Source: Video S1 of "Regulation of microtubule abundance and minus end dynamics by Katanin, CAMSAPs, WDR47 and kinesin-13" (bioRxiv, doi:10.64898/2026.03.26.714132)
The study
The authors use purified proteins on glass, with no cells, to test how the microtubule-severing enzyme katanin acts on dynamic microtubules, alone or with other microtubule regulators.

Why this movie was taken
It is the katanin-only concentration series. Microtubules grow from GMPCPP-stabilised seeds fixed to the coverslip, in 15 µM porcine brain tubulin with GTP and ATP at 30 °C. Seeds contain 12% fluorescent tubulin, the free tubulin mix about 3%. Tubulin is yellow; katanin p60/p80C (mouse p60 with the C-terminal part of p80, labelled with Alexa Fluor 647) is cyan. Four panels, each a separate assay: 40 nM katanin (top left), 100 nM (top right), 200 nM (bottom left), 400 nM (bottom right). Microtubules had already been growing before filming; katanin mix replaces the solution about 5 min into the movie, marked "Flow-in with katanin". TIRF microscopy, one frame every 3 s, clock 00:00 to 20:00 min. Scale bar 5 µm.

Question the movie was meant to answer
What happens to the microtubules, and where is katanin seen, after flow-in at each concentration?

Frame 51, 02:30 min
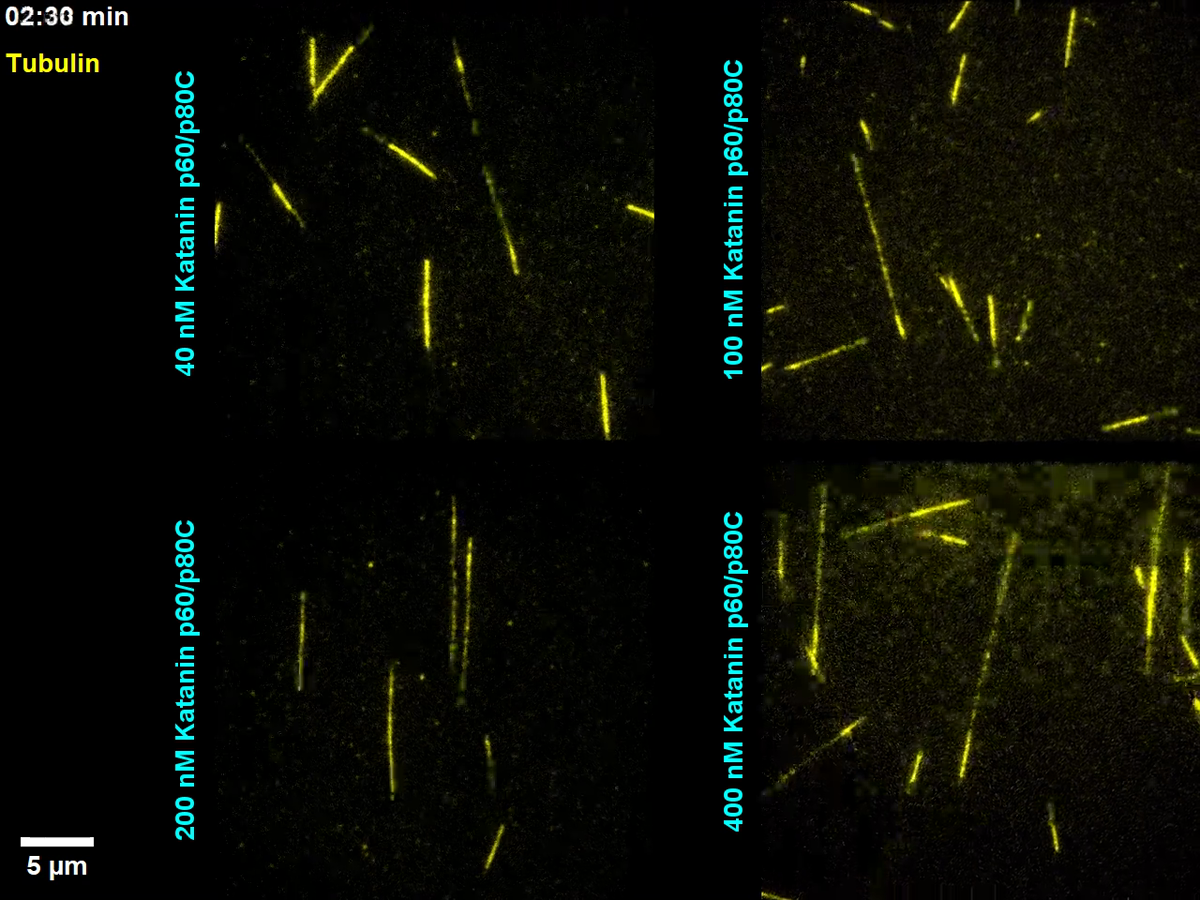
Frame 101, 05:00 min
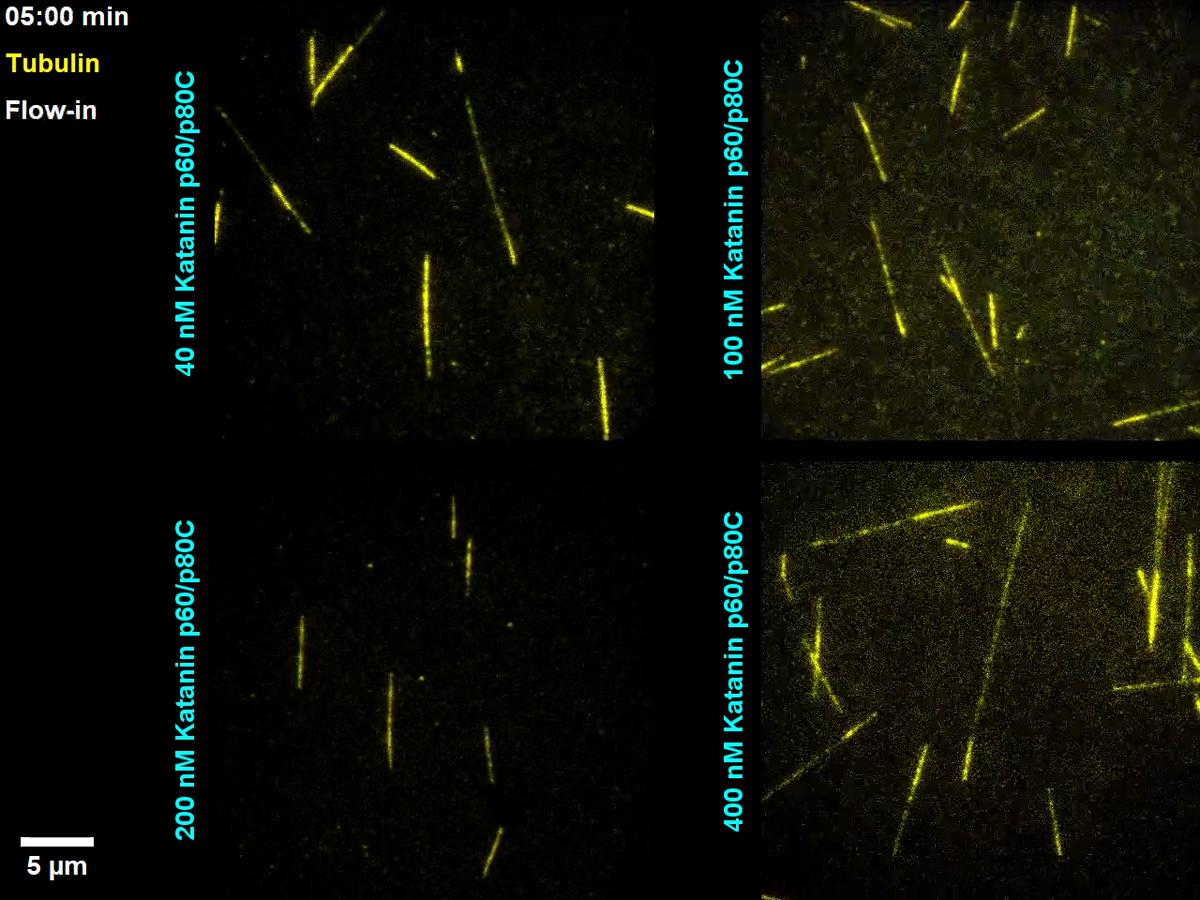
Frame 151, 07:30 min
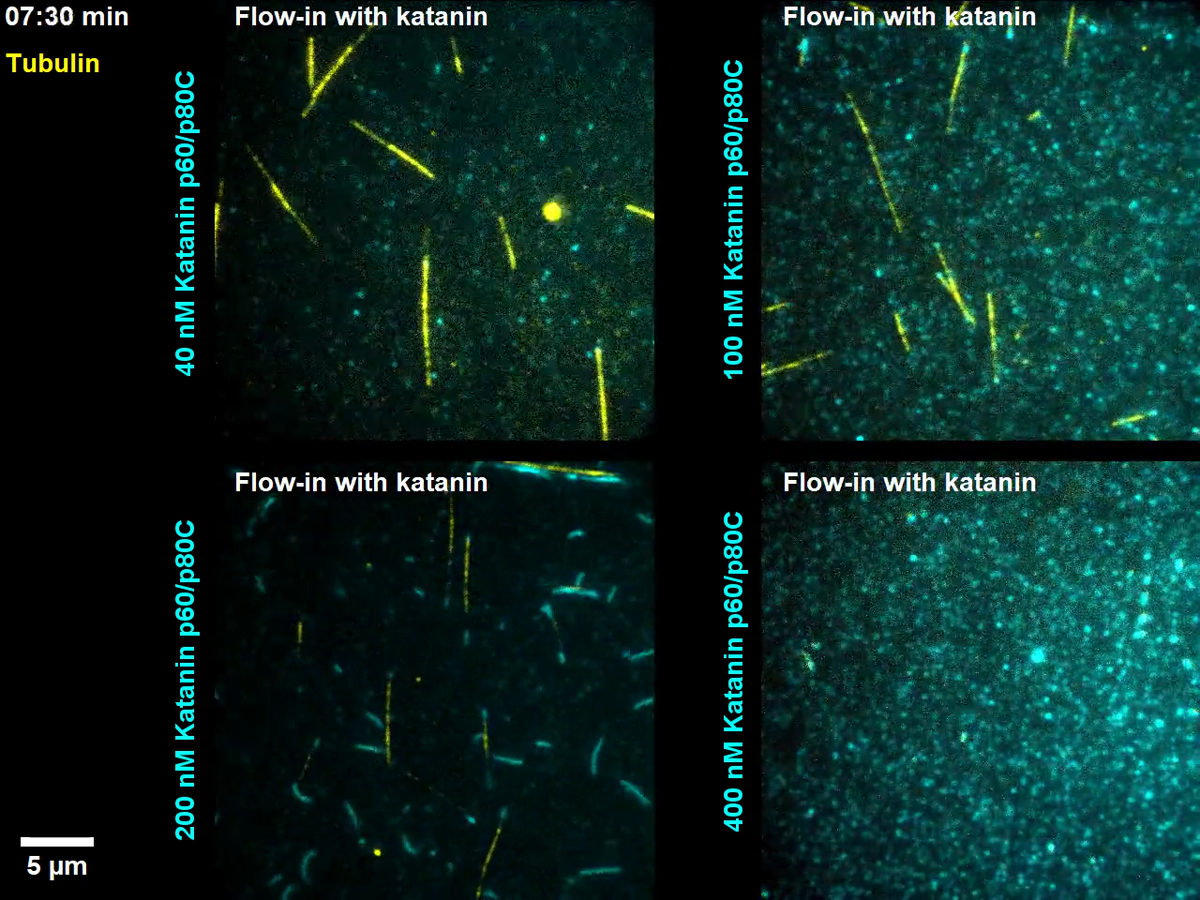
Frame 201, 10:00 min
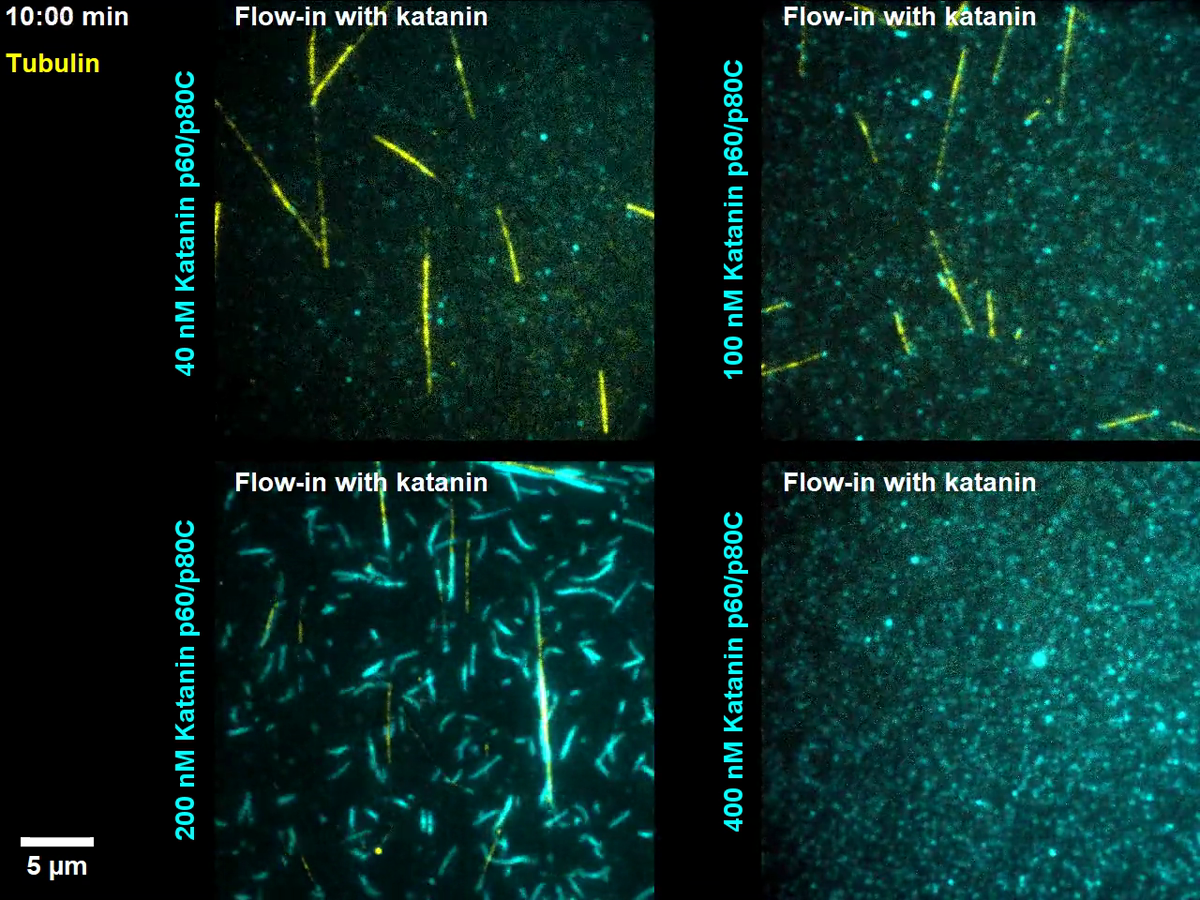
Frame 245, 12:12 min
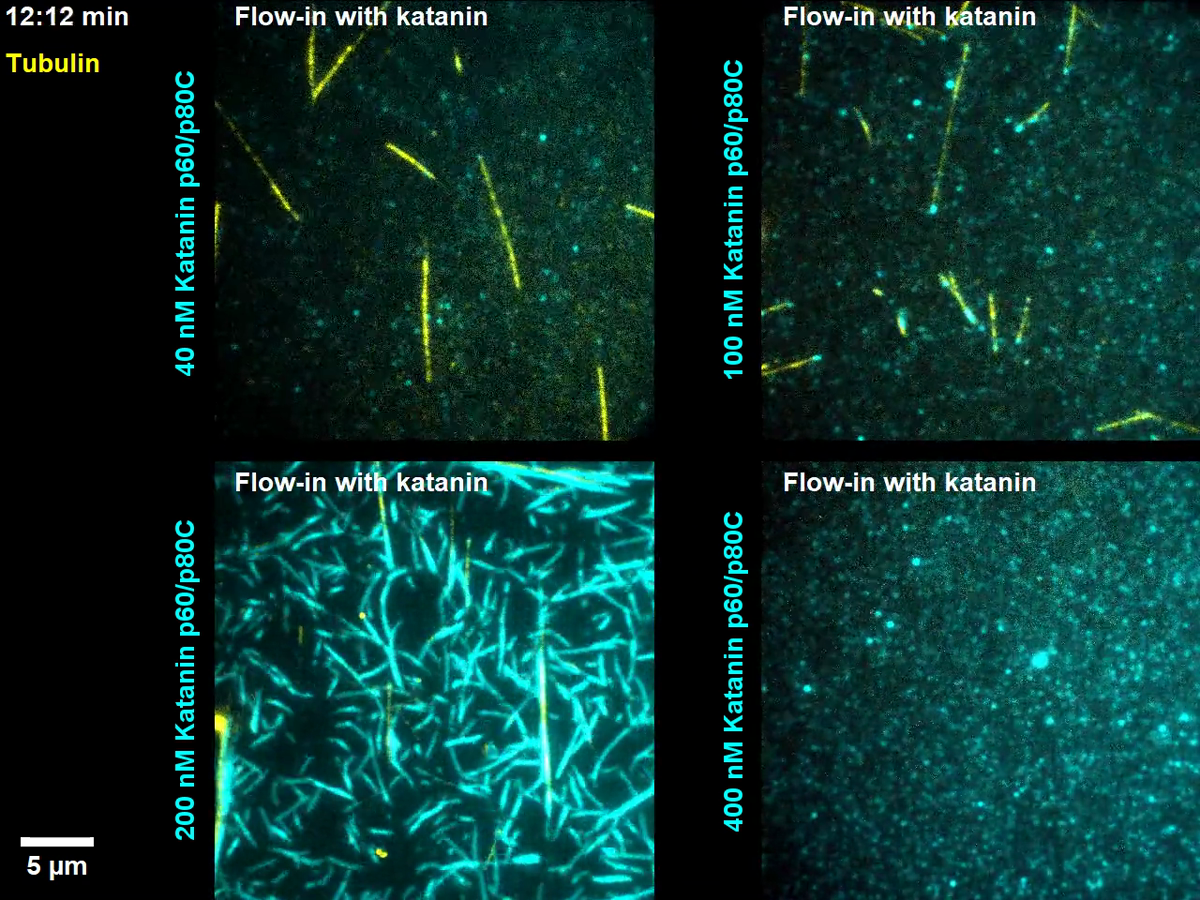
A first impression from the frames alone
Short, often curved, katanin-rich rods appear in large numbers without a visible parent microtubule. Seen: from about 06:03 rods roughly 1-2 µm long appear all over the field, many visibly bent, and multiply severalfold by 10:00. They are too far from the few seeds and too numerous to be pieces of the polymer seen before flow-in. Known: intact microtubules are very stiff, so bends over 1-2 µm are unexpected without force or lattice damage. Inference: they could be severed pieces made elsewhere in the chamber, microtubules nucleated by katanin-tubulin complexes in solution, or katanin-tubulin co-assemblies that are at first incomplete tubes. Weak tubulin is expected from 3% labelling, so it does not decide the matter. Nucleation by katanin itself would differ from amplification by cutting.

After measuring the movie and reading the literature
Bent katanin-coated rods arrive without visible parents
In the one field filmed with 200 nM katanin alone, short rods coated with the severing enzyme appear across the glass, 22 of the first 26 more than 1 µm from any earlier microtubule, and they are clearly more bent than ordinary microtubules measured the same way; where they were made was not tested.

What could not be tested comes first: there is no chamber without seeds, without tubulin or with inactive katanin, so the origin of the rods is open. Everything here is one field of one 200 nM assay.

Before katanin arrives, this field holds only about 20 µm of microtubule. About 15-20 seconds after the enzyme's colour rises, short cyan rods begin to appear all over the glass (frames 124-126). By frame 200 there are 98 katanin objects with a total length of 170 µm. The first reader's description holds, with an onset a few seconds later.

Local cutting explains the first wave poorly. Of 26 isolated early arrivals, 22 were more than 1 µm from any earlier microtubule, and their median distance equals that of random points. Only two clean splits were found in the first 15 frames. Local polymer length stays at 16-22 µm, although the number of yellow objects rises from 5 to 12, so some local cutting may occur. Six of the 26 were already over 1 µm at first sight, too long for growth at about 1.2 µm/min between frames; the other 20 were shorter and may have grown in place. Crops show some rods coming into focus and pivoting, and a 15 µm bundle lands whole. Later, rods grow and splits become frequent, which fits the paper's word "amplification".

The rods are also bent: a median 26 degrees (92 measurements), against 3.6 for pre-flow polymer of matched length (47) and 1.8 for simulated straight rods (94). Some are straight, and some bends flip sign. Whether katanin softens them, or pinning and flow bend them, is untested.

Pieces cut elsewhere and regrown are the plainest source. Assembly in the katanin-tubulin mix remains possible, but no such rods appear at 400 nM or at 200 nM with CAMSAP3, which counts against it unless destruction hides them. Aggregates without tubulin are unlikely, because rods grow and the paper's tubulin-channel measure rises, but colour leakage stops the movie from showing tubulin in them.

Bent katanin-rich pieces recur in one of four other movies, S2 at 100 nM with CAMSAP3, first beside fragmented parents, and in Fig. S2E. Parentless rods recur in none. The paper shows this field in Fig. 1D; I found no remark on missing parents or bending. Amplification by severing enzymes is known, and three key papers could not be opened.

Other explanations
1. Cutting of microtubules in view as the main source of the first rods: about 10%. Against: births no nearer to parents than chance (22 of 26 beyond 1 µm), only 2 early splits, total local length roughly kept. For: 4 of 26 within 1 µm, and local red objects rise from 5 to 12, which may include cuts. Cutting of rods probably drives later multiplication.
2. Nucleation or co-assembly by katanin and tubulin: about 25%. For: rods appear about 15-20 s after katanin signal; they carry 2-3 times the raw blue of seeds (58.6 v 27.4 at frame 140). Against: none seen at 400 nM, or at 200 nM with CAMSAP3, though faster destruction there could hide them.
3. Pure katanin aggregates: about 8%. For: the authors mention aggregation, but for full-length katanin; tubulin in rods is not shown directly here. Against: rods grow, shrink and split, and Fig. 1F rises.
4. Imaging artefact: about 2%. Simulated straight rods and pre-flow microtubules measured the same way are straight. Display gain differs between panels, so colour intensities are not comparable across concentrations.
5. Bends from flow or surface pinning of otherwise ordinary microtubules: not excluded; some bends flip sign, others persist.

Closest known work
Nearest opened: PMC13229199 (passages; spastin). It describes amplification by severing enzymes through GTP-tubulin repair and stable new ends, citing Vemu 2018 and Kuo 2019, and notes de novo nucleation in its own control at higher tubulin. Same: a severing enzyme plus free tubulin raises microtubule number. Left as new, in the passages read: unrooted arrival and bending of enzyme-coated rods.
PMC6618852 (opened, passages): katanin depolymerises stabilised microtubules and binds free tubulin; no rod assembly or bending in the passages.
PMC6510489 (Vemu 2018), PMC6431158 (Kuo 2019) and PMC5458804 (id recalled for Jiang 2017, the same group's katanin assay): tried, not in the open collection. They could already contain this, so novelty is not established.
PMC9719553 (abstract only): microtubule breaking rises with curvature in gliding assays.

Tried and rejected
Tubulin content from the red channel: rejected because of colour leakage. Automated births/deaths (817/698): inflated by threshold flicker; only persistent isolated events used. Fall of tubulin background as depletion: also at 100 nM, so not specific. First bend estimate without a length cut: short pre-flow objects also gave false bends, so redone at >=1.6 µm with simulated straight rods. Persistence length and the word 'soft': dropped, since pinning and flow are uncontrolled. 'Uncut' local polymer: dropped, since red object number rose. Low blue background as loss of free katanin: display gain differs.

